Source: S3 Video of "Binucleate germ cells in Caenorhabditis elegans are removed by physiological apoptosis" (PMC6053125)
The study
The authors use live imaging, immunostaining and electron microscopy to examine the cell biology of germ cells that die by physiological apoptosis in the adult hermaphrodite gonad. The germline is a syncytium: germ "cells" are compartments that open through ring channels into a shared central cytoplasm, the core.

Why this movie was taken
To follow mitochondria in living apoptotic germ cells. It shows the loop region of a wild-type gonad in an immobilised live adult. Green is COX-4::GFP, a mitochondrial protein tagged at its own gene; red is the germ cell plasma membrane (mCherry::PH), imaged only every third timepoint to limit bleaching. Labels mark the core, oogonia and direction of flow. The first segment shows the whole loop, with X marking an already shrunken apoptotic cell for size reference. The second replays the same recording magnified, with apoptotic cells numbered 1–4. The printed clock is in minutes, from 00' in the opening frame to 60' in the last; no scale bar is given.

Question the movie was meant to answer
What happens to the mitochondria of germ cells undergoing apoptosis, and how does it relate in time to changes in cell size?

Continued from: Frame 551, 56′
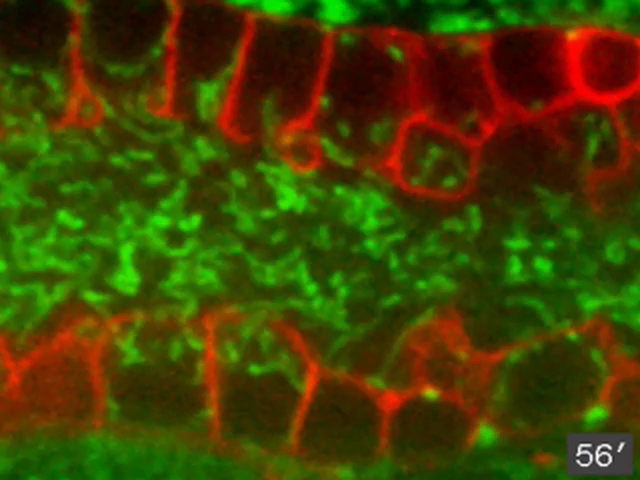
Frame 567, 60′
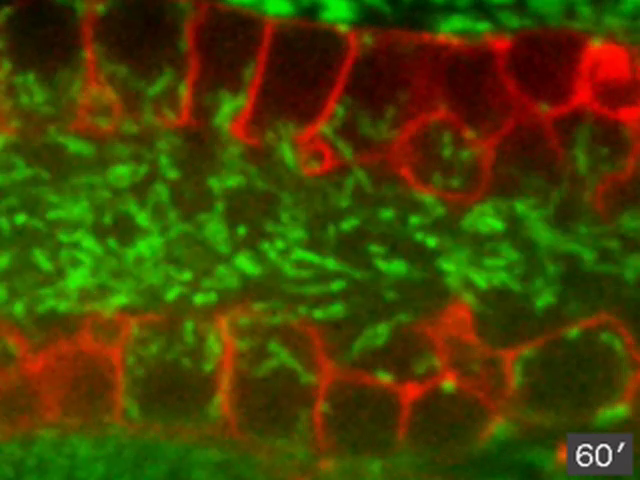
The gonad ends the hour with another late corpse apparently entering breakdown. The round, mitochondria-poor cell beside cell 3 keeps a hollow mCherry::PH rim until about 58′, then at 60′ an intense mass fills its outer-wall side, much as X filled at 38′. Membrane is probably collapsing into its engulfed compartment, though the leftover corpse alongside, or a grazing plane as the tissue drifts, could contribute.

Germ cells 1 and 4 stay empty and closed, now both about 60% of their starting area, while mitochondria collect in the notch just above them, so emptying has been maintained without refilling. Cell 4's other neighbour still holds threads at undiminished size, as does the small bulging cell. The candidate beside cell 3 remains almost empty, but its partition blurs, so its fate is unresolved.

Overall, cells 2 and 4 lost most of their mitochondria near full size and shrank afterwards, and cell 3 shrank slowly after emptying. Intact threads in mouths, without visible fragmentation, favour export to the core, but no mitochondrion was tracked throughout.

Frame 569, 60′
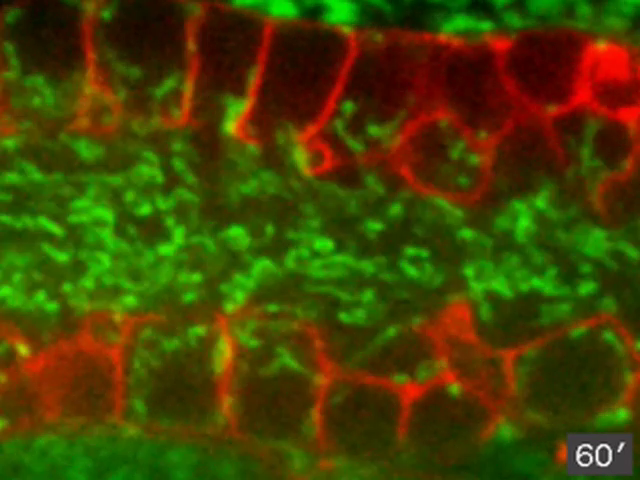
Core mitochondria keep streaming toward X while germ cells 1 and 4 stay empty beneath them, so the last moments add no new emptying or collapse. Several mitochondrial clusters advance past the partitions. The branched threads in cell 4's other neighbour and the rim of mitochondria around the large round cell's centre hold position, so this is cytoplasm moving relative to tissue rather than drift. In the notch above cell 4, a broad mitochondrial profile becomes a thin strand, again probably stretched by local flow outside the cell.

The membrane pattern is essentially identical throughout, probably a repeated mCherry::PH exposure. It therefore cannot confirm the late corpse's breakdown or that cells 1 and 4 are still sealed.

Threads become clearer at a core-facing base beside the small bulging cell, while the cytoplasm behind stays dark. They lie on the side away from cell 3, so they more likely belong to the next germ cell than to the candidate, which still shows almost none.

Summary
The germline shares cytoplasm through its core, supplying growing oogonia while other germ cells die and are broken down. Cell 1 opened to the core but was already almost free of mitochondria at 00′. Cell 3 emptied at 00′, and cell 2's threads withdrew to its mouth and were gone by about 06′. Cell 4 emptied with reversals, mainly from 22′ to 34′, while its neighbours kept mitochondria. Shrinkage varied: cell 2 lost over half its area between 04′ and 12′ and became a membrane-rich remnant. In this plane cells 1 and 4 fell slowly to about 60% of their starting area and cell 3 to about half, while a mitochondria-containing neighbour kept its size; cells 1 and 4 looked sealed by 52′. Older deaths ran in parallel: X, already small and emptied, filled with mCherry::PH at 38′, and the outer-wall corpses dwindled. Engulfment by sheath cells is known from other work [PMC11376560]; sheath cells are not marked here. Oogonial partitions kept moving downstream, consistent with continued provisioning.

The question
Apoptotic germ cells lose their mitochondria before most of their volume, probably by exporting them intact to the core. The movie answers the timing clearly for cells 2 and 4, and reasonably for cell 3; cell 1 emptied before recording. The two steps can be close: cell 2 began shrinking as its last thread left. A later study with another marker found loss and shrinkage simultaneous, one to two hours before corpse formation [PMC11376560]. The fate is answered partly. Cell 2's thread retreats from base to mouth, threads trail from cell 3's mouth into the core, and strands leave cell 4's mouth at 22′ and 32′. No swelling or fragmentation is visible, but no mitochondrion was tracked throughout. Cell 4's near-constant size while emptying argues against simple bulk outflow. In the same study's klc-1 mutant movie, a germ cell shrinks and closes with mitochondria still inside, so selective, kinesin-dependent transport fits better, and shrinkage does not require emptying. Compare 04′, 12′, 32′, 36′ and 60′ for shrinkage.

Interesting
1. Emptied cells stay empty while apparently open: cell 3 early on, and cell 4 at 44′ with core mitochondria at its lip. Cells 1 and 4 also stayed clear when core streaming almost stopped between 48′ and 52′, by which time both looked sealed. Directed transport or a cytoskeletal barrier could exclude mitochondria from open cells. I am moderately sure, since an opening can be misjudged in one plane. Test with volumetric imaging, photoconverted mitochondria, and acute microtubule or kinesin disruption.

2. Emptying does not set how fast shrinkage follows: cell 2 shrank within about eight minutes, while cells 1, 3 and 4 shrank slowly. Pressure-driven drainage into the core [PMC8548275] or actomyosin constriction of the opening [PMC11376560] may expel the remaining cytoplasm. I am fairly sure of the difference, though not of its cause. Test by imaging actomyosin with a cytoplasmic tracer and inhibiting myosin.

3. A small closed profile bulging into the core keeps mitochondria from 24′ to 60′. It could be a cell that failed to export, or the tip of a healthy cell. I am sure of its contents in this plane, but not of its identity. Test with serial sections, a nuclear marker and a caspase or CED-1 reporter.

